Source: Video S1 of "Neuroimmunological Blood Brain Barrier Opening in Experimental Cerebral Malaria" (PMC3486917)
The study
The authors infect mice with different rodent malaria parasites, compare disease and brain blood vessels, and use intravital confocal microscopy through a cover-slipped cranial window to watch blood cells in small vessels of the cerebral cortex of living, anaesthetised mice.

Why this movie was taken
It is part of the basic description of the imaging method. A Swiss Webster mouse was infected with Plasmodium berghei ANKA expressing GFP. Green: parasites, marking infected red blood cells. Red: BSA-Texas Red, an injected plasma marker showing the vessel lumen. Blue: Hoechst, nuclei. Uninfected red cells and other unlabelled blood cells exclude the plasma marker and look dark. The laser scan is slow relative to moving blood, so cell shapes can be distorted. Single panel showing a branched vessel; the paper does not identify the bright red patches at lower right. Printed clock 0 to 44.01 s, 55 frames, about 0.8 s apart. No scale bar in the frames.

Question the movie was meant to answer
How do infected and uninfected blood cells appear as they move, and what does this indicate about blood flow in each branch of the vessel?

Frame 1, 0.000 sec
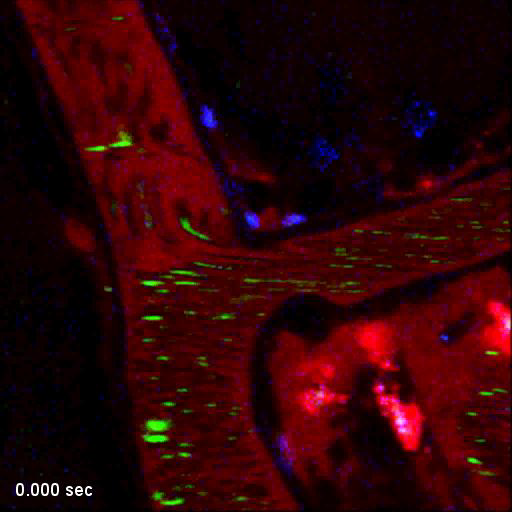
This is a branched vessel on the cortical surface of a living mouse, where red cells, some carrying GFP-expressing *P. berghei* ANKA, travel in plasma marked by BSA-Texas Red. Hoechst-stained nuclei along the wall probably belong to endothelial or perivascular cells, and those farther out to the surrounding tissue. Normally, pressure differences drive blood through each branch, and red cells divide unevenly at junctions, so neighbouring branches can differ in both speed and haematocrit. The movie tests whether the appearance of the cells reveals those differences.

The branches are already in different states. In the lower trunk and right-hand branch, infected cells register as thin dashes and uninfected cells as dense, fine dark striations, as expected when blood crosses the slow laser scan quickly. The upper branch has brighter plasma and fewer, broader dark cell profiles, some drawn out along the vessel, plus a curved infected cell near the junction. Blood there is probably slower and poorer in red cells, and a fairly sharp boundary separates it from the fast stream. These shapes are largely scan-made, so they do not show real deformation, and one frame cannot establish flow direction or whether any infected cell is adhering to the wall.

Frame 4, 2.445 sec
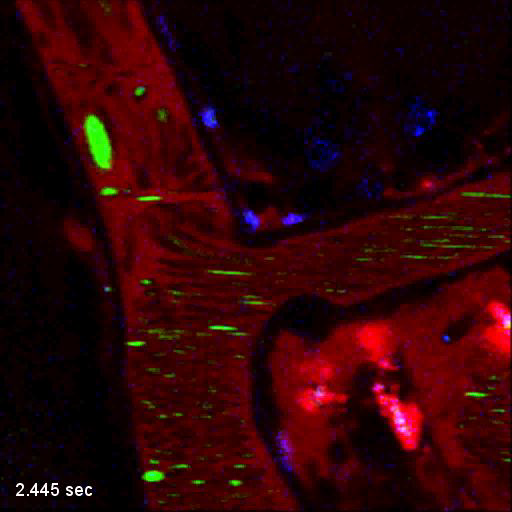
The upper branch is perfused but unsteady, and its infected cells are passing through. The curved infected cell near the junction is gone by 0.815 s, so it was not adhering there, and uninfected cells form a new dark pattern in each frame. The large elongated infected cell near the wall appears only at 2.445 s. It was probably stretched by moving roughly with the advancing scan, which, if the scan runs downward, would mean flow toward the junction.

Lower in the branch, flattened infected cells sit on or near a thin discontinuity that crosses the lumen and lies farther down in successive frames. A brief, rhythmic flow surge or tissue movement, perhaps from breathing, could produce this if each scan caught it slightly later. Slowly advancing cells remain possible, since a similar pair appears in the first two frames.

Dark streams curve from this branch into the right-hand branch and merge with the fast stream, whose dashes and fine striations persist. This suggests two streams converging, though direction is not proven.

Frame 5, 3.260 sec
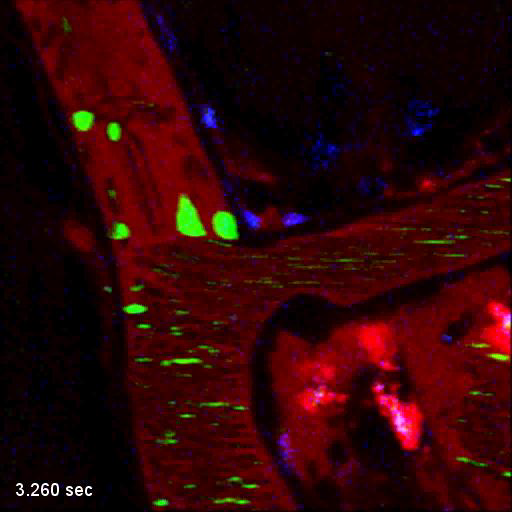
Flow in the upper branch appears to slow between brief surges. Several infected cells now register as large, fairly compact bodies, so they moved little while the scan crossed them. The round one near the far wall lies on the same streamline as the long cell at 2.445 s, a little farther upstream, so it may be that cell caught at a slower moment. Another bright cell nearer the junction continues a track that has crept down the same wall since the start. Slow wall cells are therefore possible, but nothing yet shows adhesion.

The triangular cell, its blunt neighbour beside the junction and a third at the opposite wall all end at about the same scan level. Such a shared cut-off suggests that blood across the whole lumen jerked at one moment. A fainter disturbance higher in the branch has shifted down by a similar amount, as a rhythmic pulse would; heartbeat is possible as well as breathing. Faster blood at the junction may sharpen the lower cut.

Plasma fills more of the upper lumen, so fewer uninfected cells are passing there. The trunk and right-hand branch stay fast, with thin dashes and fine striations.

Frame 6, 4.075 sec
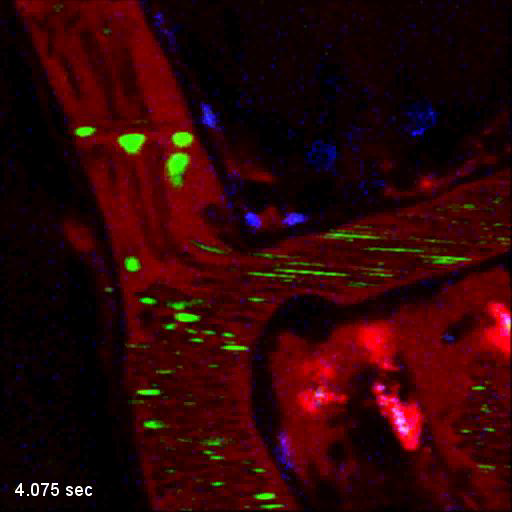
Flow in the upper branch still looks pulsed, and its infected cells keep moving through. The triangular cell and its blunt neighbour beside the junction are gone, so neither was adhering there. Higher up, three infected cells lie in a row just below the upper disturbance, now slightly farther down. The flat-topped one looks like the reverse of the earlier shared cut-off, as if the scan caught it just as a surge ended. Dark tracks of uninfected cells also break here, supporting a jerk across the whole lumen.

At 3.260 s the two disturbances lay roughly a quarter of a scan apart, about 0.2 s if scanning fills most of each frame interval. That tentatively favours heartbeat over breathing.

The sharp lower edge has softened, so it was partly timing. Dark tracks and a thin infected streak now bend smoothly into the right-hand branch, where blood remains fast, as in the trunk. This fits cells accelerating into that stream, though direction remains inferred.

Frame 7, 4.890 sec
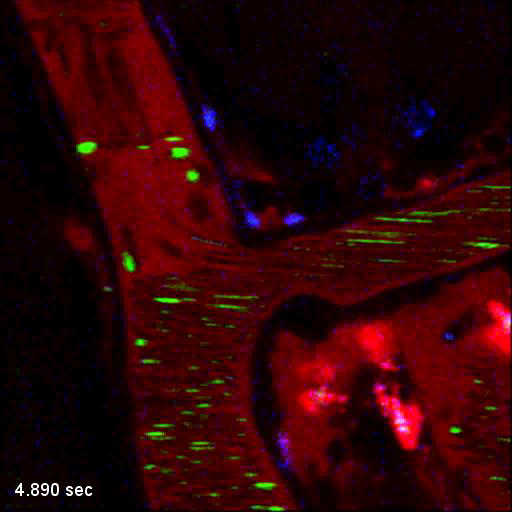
The upper branch keeps pulsing as its infected cells move through, and the rhythm is now better supported. The disturbance crossing its lumen is lower again, with several infected cells registering beside it, while a fresh one appears near the top of the branch. The two lie about a quarter of a scan apart, as at 3.260 s, so a pulse of roughly 0.2 s remains the best reading. That would be plausible for the heart of an anaesthetised mouse.

Just above the junction, the branch carries mostly plasma with a few broad dark profiles, so few uninfected cells are passing there. An infected cell again lies by the wall opposite the right-hand branch, longer than the round one at 4.075 s. If the upper and trunk streams meet head-on and turn into the right-hand branch, this wall would be a low-flow zone where a cell could linger. It may equally be a new arrival, so adhesion is not shown.

The trunk and right-hand branch stay fast.

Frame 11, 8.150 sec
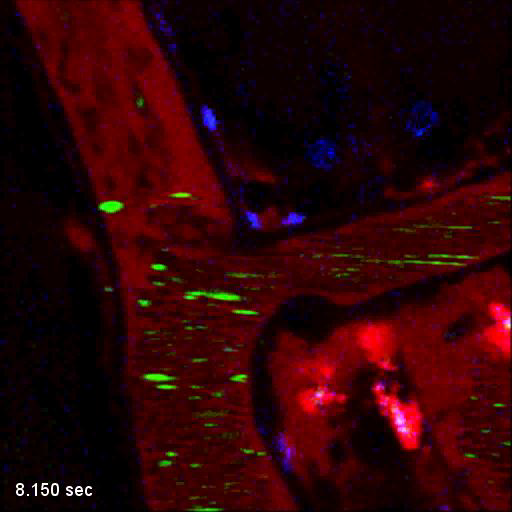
The upper branch appears to feed the right-hand branch, accelerating infected cells as they leave the junction. At 7.335 s one registers as a compact head in slow blood with a thin tail running down into the right-hand branch. If the scan runs downward, the tail came later, so the cell was swept that way. The cell by the wall opposite has moved on, arguing against adhesion or long trapping there.

Along the same wall higher up, a bright infected cell recurs in every frame, each time nearer the junction, covering about half a vessel width in 3.3 s. It may be one cell slowly rolling or marginating, an idea I discounted too readily earlier. But it stays with the pulse disturbance, which also descends, so successive cells caught at the same phase remain possible.

By 8.150 s uninfected cells there appear as small separate profiles rather than long tracks, suggesting a momentary lull. The trunk and right-hand branch remain fast.

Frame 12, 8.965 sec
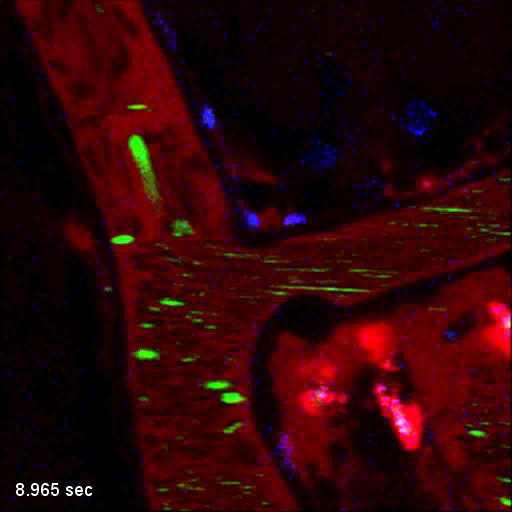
Blood in the upper branch is still moving between pulses. A new infected cell is drawn out along mid-lumen into a bright head and fading tail, between two pulse disturbances still about a quarter of a scan apart. If the scan runs downward, the cell travelled with it toward the junction, and the fading suggests that it slipped out of the focal plane. A dim, mottled infected cell nearby ends abruptly where dark profiles across the lumen also break, as a surge would cause.

The bright wall cell recurs for an eighth frame running, hugging the same wall and now about one vessel width nearer the junction than at 3.260 s. From 4.890 s no other bright infected cell waits behind it along that wall, so one cell creeping through the slow wall layer fits better than a fresh cell in every frame. Its flattening would mark only the moment at which a surge coincides with the scan.

I earlier equated compactness with slowness, but direction matters too: cells moving against the scan would look flattened. The short, flat trunk cells would therefore fit upward flow meeting the upper stream. Long, thin dashes still indicate fast blood in the right-hand branch.

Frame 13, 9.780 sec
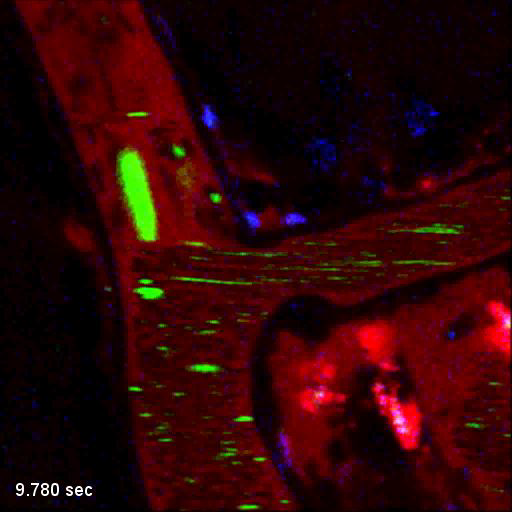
Between surges, the upper branch carries its midstream infected cells toward the junction faster than those at its edge. The large, drawn-out infected cell and two small round ones by the opposite wall were crossed by the scan at about the same time, so pulse phase cannot explain the difference. Wall drag slowing the edge cells probably does, although small parasites or partial focus could also make them look compact.

The long cell is about four times longer than wide. If the scan runs downward, it was following at perhaps three quarters of the scan's speed, staying in the focal plane. It ends flat at the lower pulse disturbance, probably because the next surge abruptly carried it off the scan line.

The bright wall cell, which had crept to the junction by 8.965 s, is no longer at the disturbance. It has probably passed on into the junction stream; a flattened cell lower down by the same wall could be it. The pulse spacing is unchanged, and the right-hand branch still draws fast, thin streaks from the junction.

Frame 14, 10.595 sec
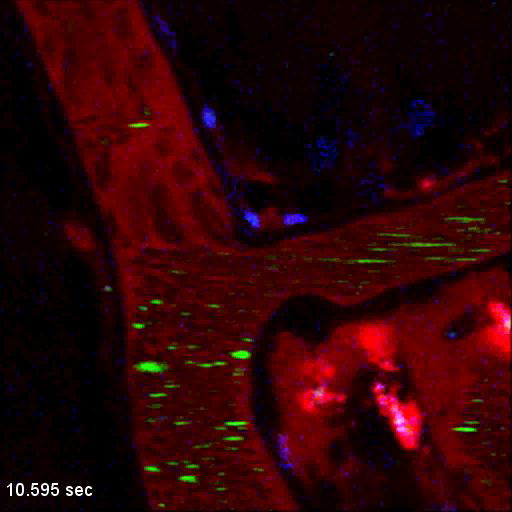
The upper branch keeps carrying cells toward the junction, and its uninfected red cells now show the same motion as the infected one just before them. The long infected cell is gone, so it was in transit. In its place, broad dark profiles lie along the flow, small and oval higher up but drawn out just above the junction, where they break at the lower pulse disturbance. If the scan runs downward, blood was probably speeding up as it neared the junction or the next surge. Stretching therefore reflects motion, not infection.

The only distinct infected cell left in this branch is a thin one at the upper disturbance, probably caught during a surge. With so few cells per frame, this says little about parasitaemia.

The trunk still delivers many flattened infected cells. Two of the thickest lie near opposite walls, as wall drag would predict, although cell size and focus also matter. Its higher count per frame partly reflects faster delivery past the scan, not necessarily a higher infected fraction.

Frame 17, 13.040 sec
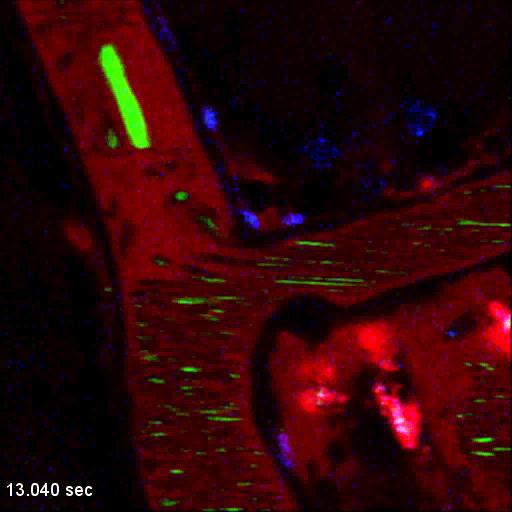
The upper branch still moves infected cells in pulses, and one now registers as its longest streak yet. The cell is about six times longer than wide, so if the scan runs downward, its speed along the scan was probably more than four-fifths of the scan's. Even brightness suggests that it stayed in focus until it ended flat at the pulse disturbance. A fainter neighbour toward the wall stays short, as slower edge flow would predict.

A thin mid-lumen infected cell recurred in every frame from 8.965 to 12.225 s beside the upper disturbance, hardly changing its distance from the walls, and the long streak now lies on nearly the same streamline. It may be the same cell, flattened when a surge coincides with the scan and stretched when the scan follows it between surges. If so, blood here advances little from beat to beat, although new arrivals in the same lane cannot be excluded. Disturbance spacing remains about a quarter of a scan, so only the timing between heartbeat and scan probably changed.

With the lower disturbance now below the junction, the sharp edge there gives way to dark tracks curving into the right-hand branch. That branch and the trunk remain fast.

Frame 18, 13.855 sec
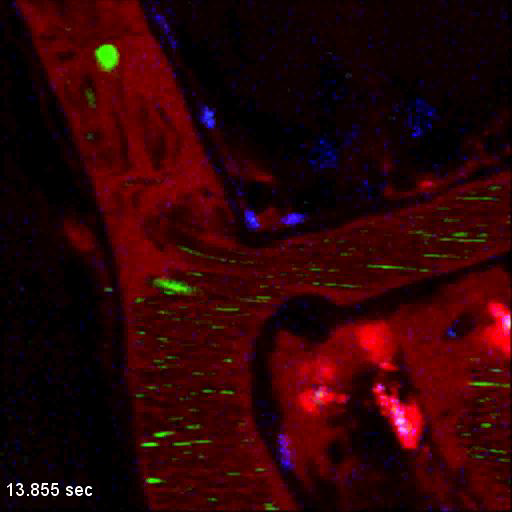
Blood in the upper branch now appears to rock with each pulse, being carried toward the junction between surges and thrown back upstream by them. At 13.040 s the scan followed a mid-lumen infected cell through most of a pulse interval, for nearly a vessel width. A bright round one now registers where that streak began, on the same streamline just below the upper disturbance. If it is the same cell, the surges between have returned it upstream; a fixed cell could not look that stretched. A second cell in the same lane remains possible. The round shape means that it moved little as it was scanned.

Lower down, uninfected cells form long tracks that break at the next disturbance, where one dark profile is flattened across the flow. If the scan runs downward, blood probably pauses after a surge and then speeds up toward the junction until the next one. Disturbance spacing is still about a quarter of a scan.

At the junction, a thick infected streak tilts toward the right-hand branch, where the upper and trunk streams seem to meet. A thinner one curves into that branch, supporting acceleration into it. The trunk and right-hand branch remain fast.

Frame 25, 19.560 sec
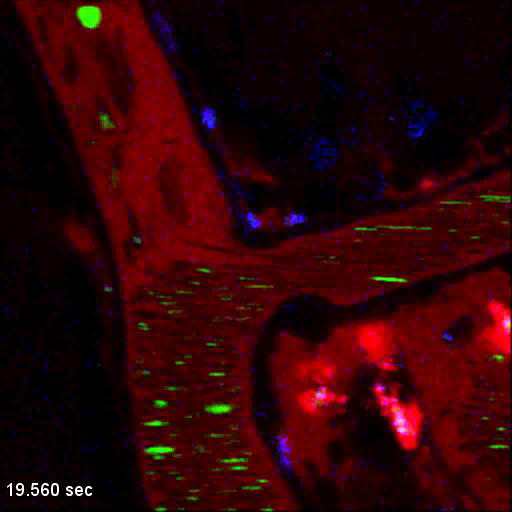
The upper branch mostly rocks with each pulse, and one infected cell probably shows this over many beats. In every frame since 8.965 s, an infected cell has registered on one mid-lumen streamline. It is flat whenever it coincides with the upper disturbance, stretched at 13.040 s between surges, and round at 13.855 s and again now, just after a surge. Its apparent position swings over about a vessel width, so it is not attached to the wall, yet it makes no lasting progress toward the junction in more than ten seconds. Successive cells would have to keep to the same lane every time, which is less likely.

At 19.560 s the disturbances have shifted abruptly by nearly half a pulse interval, and this cell has changed from flat to round with them. The next disturbance lies about a quarter of a scan below, so pulse spacing is roughly unchanged.

At 16.300 s an infected cell at the junction leaned its fading tail toward the right-hand branch, supporting some drainage there. By 18.745 s a sharper boundary with the trunk stream had returned as the lower disturbance reached it. The trunk and right-hand branch remain fast.

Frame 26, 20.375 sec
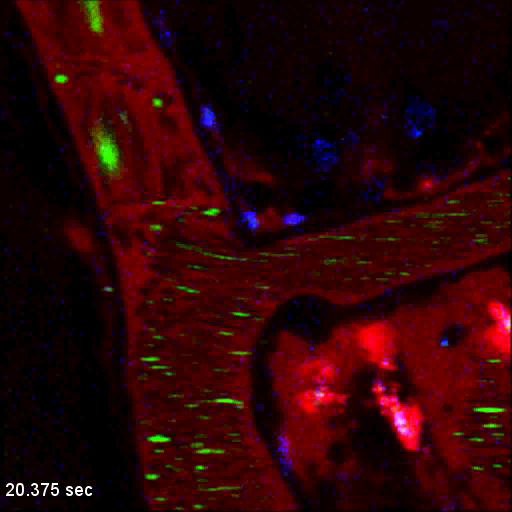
The upper branch keeps pulsing, but its beat has probably changed slightly. The disturbances have again moved by nearly half a pulse interval, to mid-branch and just above the junction, while their spacing stays about a quarter of a scan. Two such shifts in a row would fit a heart rate altered by roughly a tenth, though irregular beats or a breath remain possible.

Between these surges, an infected cell draws out along the flow, faint above and bright below. If the scan runs downward, it was entering the focal plane as it travelled. Smaller infected cells nearer the walls stay compact, again as wall drag would predict. The mid-lumen cell that looked round at 19.560 s is probably the stretched one now registering at the same place, so it has again made little progress toward the junction.

Below the lower disturbance, infected cells flatten, and one becomes a long, thin streak curving into the right-hand branch. The streak grows shallower as it enters, suggesting that this cell was caught turning and accelerating into the fast stream. The trunk also remains fast.

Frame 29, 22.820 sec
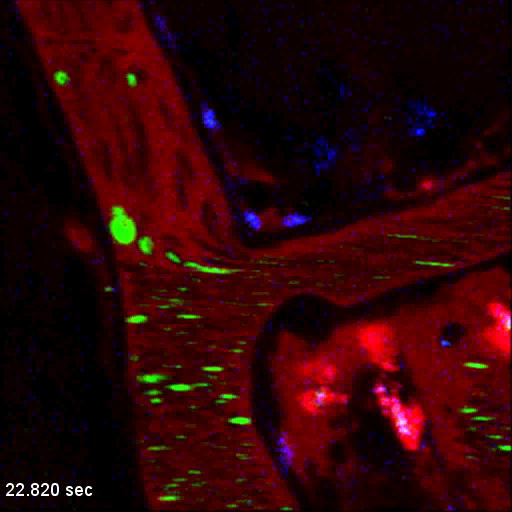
The upper branch is delivering infected cells along a curved path that ends in the right-hand branch, the clearest evidence yet that one feeds the other. They form a graded series, probably several separate cells: compact by the far wall, more drawn out across the junction, then a thin streak lying along the right-hand branch. This fits slow blood accelerating into fast flow. Uninfected cells traced the same bend at 22.005 s, as nested dark arcs.

The cell by the wall is unusually large and bright, even across the flow. A mature parasite or touching infected cells might explain it, as might a phagocyte containing parasites. It was absent at 22.005 s, so only later frames can test whether it lingers.

Uninfected tracks now run from the upper disturbance almost to the junction without a clear break, so one surge was probably weak or late. Since 20.375 s the disturbances have also shifted unevenly, so I now favour irregular pulsing over a steady change in heart rate. The trunk and right-hand branch remain fast.

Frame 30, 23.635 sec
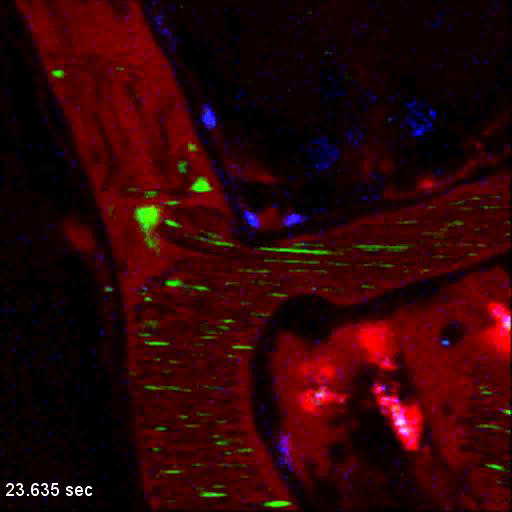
Blood in the upper branch jerks briefly once per pulse and then slows again, and infected cells now record the before, during and after of one surge. If the scan runs downward, the triangular cell by the junction-side wall was nearly still until the surge cut off its base. Several neighbours then flattened into thin streaks, and the bright flat-topped cell was caught as blood slowed. This sequence spans only about 3% of the scan, so the surge probably lasted a few hundredths of a second. A second disturbance lies about a quarter of a scan higher, so the weak or late beat was not sustained.

The large cell by the far wall has left its place, arguing against firm adhesion. The flat-topped cell lies slightly upstream and nearer mid-lumen, so it is probably a different one.

Infected streaks and dark uninfected tracks again bend into the right-hand branch. A plasma-rich wedge remains by the far wall, as expected where the upper and trunk streams meet and turn away.

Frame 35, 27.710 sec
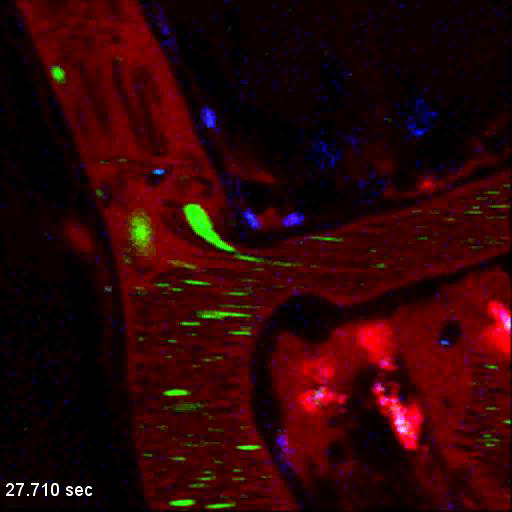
The upper branch drains into the right-hand branch, and one infected cell now appears to record the whole turn. It registers broad and bright at the junction, tapers and curves, then continues as a thin streak into the fast stream. If the scan runs downward, the line followed this cell as it accelerated, so the comet shape records its path, not its true shape. Unlike the graded series at 22.820 s, this looks like a single cell, although a second may contribute the far streak.

By the far wall, a large round infected cell at 26.895 s gives way to a blurred one slightly upstream and off the wall. It may have drifted out of focus in the low-flow zone or been replaced, so firm adhesion is unlikely.

Higher up, a smaller infected cell has appeared in every frame since 20.375 s, always about a tenth of the lumen width from the far wall. It shifts downstream and back within about a quarter of a vessel width, flat at the disturbance and round away from it. One slow cell rocking with the blood fits better than successive arrivals.

A dark mid-lumen profile carrying Hoechst signal is probably a leukocyte in transit.

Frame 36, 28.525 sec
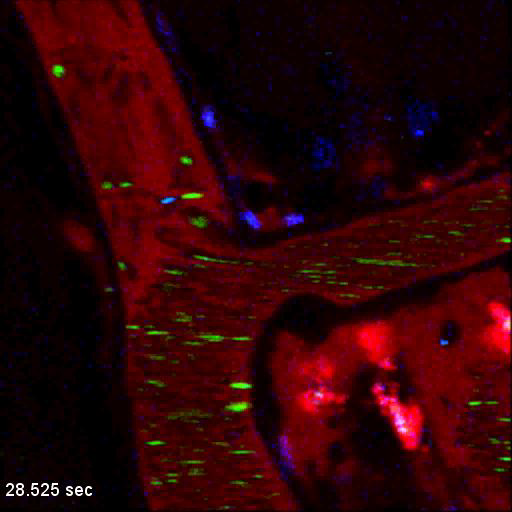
An infected cell is probably lingering at the upper branch's far wall. It has now registered in the same narrow lane for about eight seconds, and it stays round and almost in place while the clear pulse disturbance lower in the branch moves about a fifth of a vessel width toward the junction. Sluggish wall flow, slow rolling and loose tethering could all hold it there; its earlier rocking argues against firm adhesion.

Elsewhere in the branch, cells are still passing through. The comet-shaped cell and the blurred one by the far wall are gone, so neither was held. Several infected cells now lie flattened at nearly one level, as a surge would make them look. The Hoechst-bearing cell among them keeps to the same streamline and is probably the same leukocyte carried about a quarter of a vessel width downstream, although its shift matches that of the disturbance.

Plasma dominates mid-branch, where the long uninfected tracks have gone. The trunk and right-hand branch remain fast; thick infected cells along the trunk's junction-side wall again suggest wall drag.

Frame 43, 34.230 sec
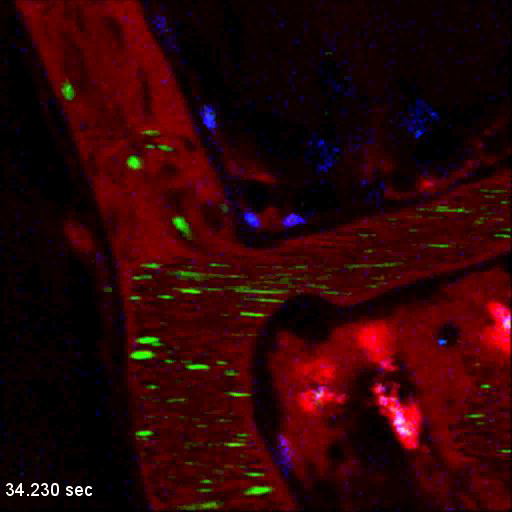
The infected cell on the upper branch's far wall is still there, rocking with each pulse. It appears in every frame about a tenth of the lumen width from the wall, drifts downstream until 32.600 s, then registers back upstream, while the wall nuclei stay fixed. Ordered by time since the last surge rather than by frame, its positions since 20.375 s form one pattern: farthest upstream soon after a surge, then drifting about a third of a vessel width downstream before the next resets it. If the scan runs downward, the surges are therefore brief backward jerks. One slow or loosely tethered cell fits best; a firmly attached cell would not swing.

The Hoechst-bearing cell is seen until 31.785 s, when it registers just below the disturbance as a rounded dark profile with an off-centre Hoechst spot. That is closer to its true form and supports a leukocyte, still near the junction. It is gone by 32.600 s.

The branch still pulses. A strongly drawn-out infected cell at 33.415 s has gone, and infected cells are now compact or oval above the junction. The sharp boundary has returned where the lower disturbance meets fast flow.

At 33.415 s an infected cell flashed in the tissue, probably crossing a capillary; it has since gone.

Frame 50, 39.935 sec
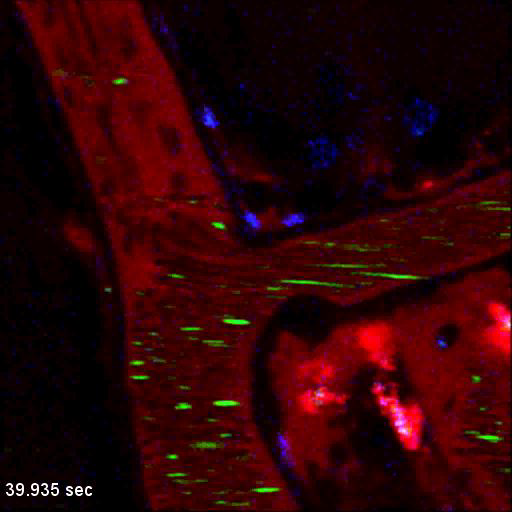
The upper branch keeps losing some cells into the right-hand branch, and a second infected cell appears to record the turn. At 39.120 s a broad, bright head narrows into a thin tail curving round the corner, like the comet at 27.710 s. It has gone by 39.935 s, while uninfected tracks still bend the same way. This repeat makes chance alignment of separate cells less likely, and slow blood accelerating into a fast stream remains the simplest explanation.

Upstream, a drawn-out infected cell at 35.860 s and another at 38.305 s also pass through. The identity of the far-wall cell is now less certain. After 34.230 s it dims, brightens at 35.860 s slightly farther upstream, nearly vanishes at 36.675 s, and is joined by other infected cells farther from the wall at 37.490 and 38.305 s. Only a dim, mottled remnant now lies in its lane at the upper disturbance. It may be drifting out of focus or have been replaced by another slow wall cell. By contrast, a tiny stationary GFP-channel spot just outside the wall, of unknown identity, keeps its place and shape.

The surges remain about a quarter of a scan apart. The trunk and right-hand branch stay fast.

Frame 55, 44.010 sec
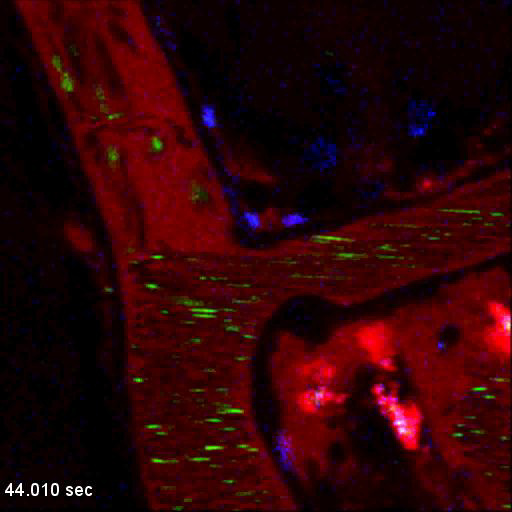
The upper branch ends the movie as it began, moving fewer blood cells more slowly and in pulses, while the trunk and right-hand branch stay fast. An infected cell at 42.380 s was stretched about four to five times longer than wide by travelling roughly with the scan; by 43.195 s it had gone, leaving a round cell and a faint stretched one nearby.

A dim, flattened infected profile by the far wall and a thin mid-lumen one recur with the nearly stationary upper disturbance until 43.195 s. The wall profile keeps its lane, and the thin one drifts only gradually toward the far wall, so each is probably one slow cell rather than a series of arrivals. By 44.010 s both disturbances have shifted downstream by over a quarter of a pulse interval. A dim pair now lies in the wall lane, so the same cell may be present with a neighbour, or it may have been replaced.

Infected cells at the junction trailed toward the right-hand branch at 40.750 and 43.195 s, supporting drainage there. Overall, infected and uninfected cells stretch or flatten alike, so their shapes report local flow, with no firm adhesion shown.

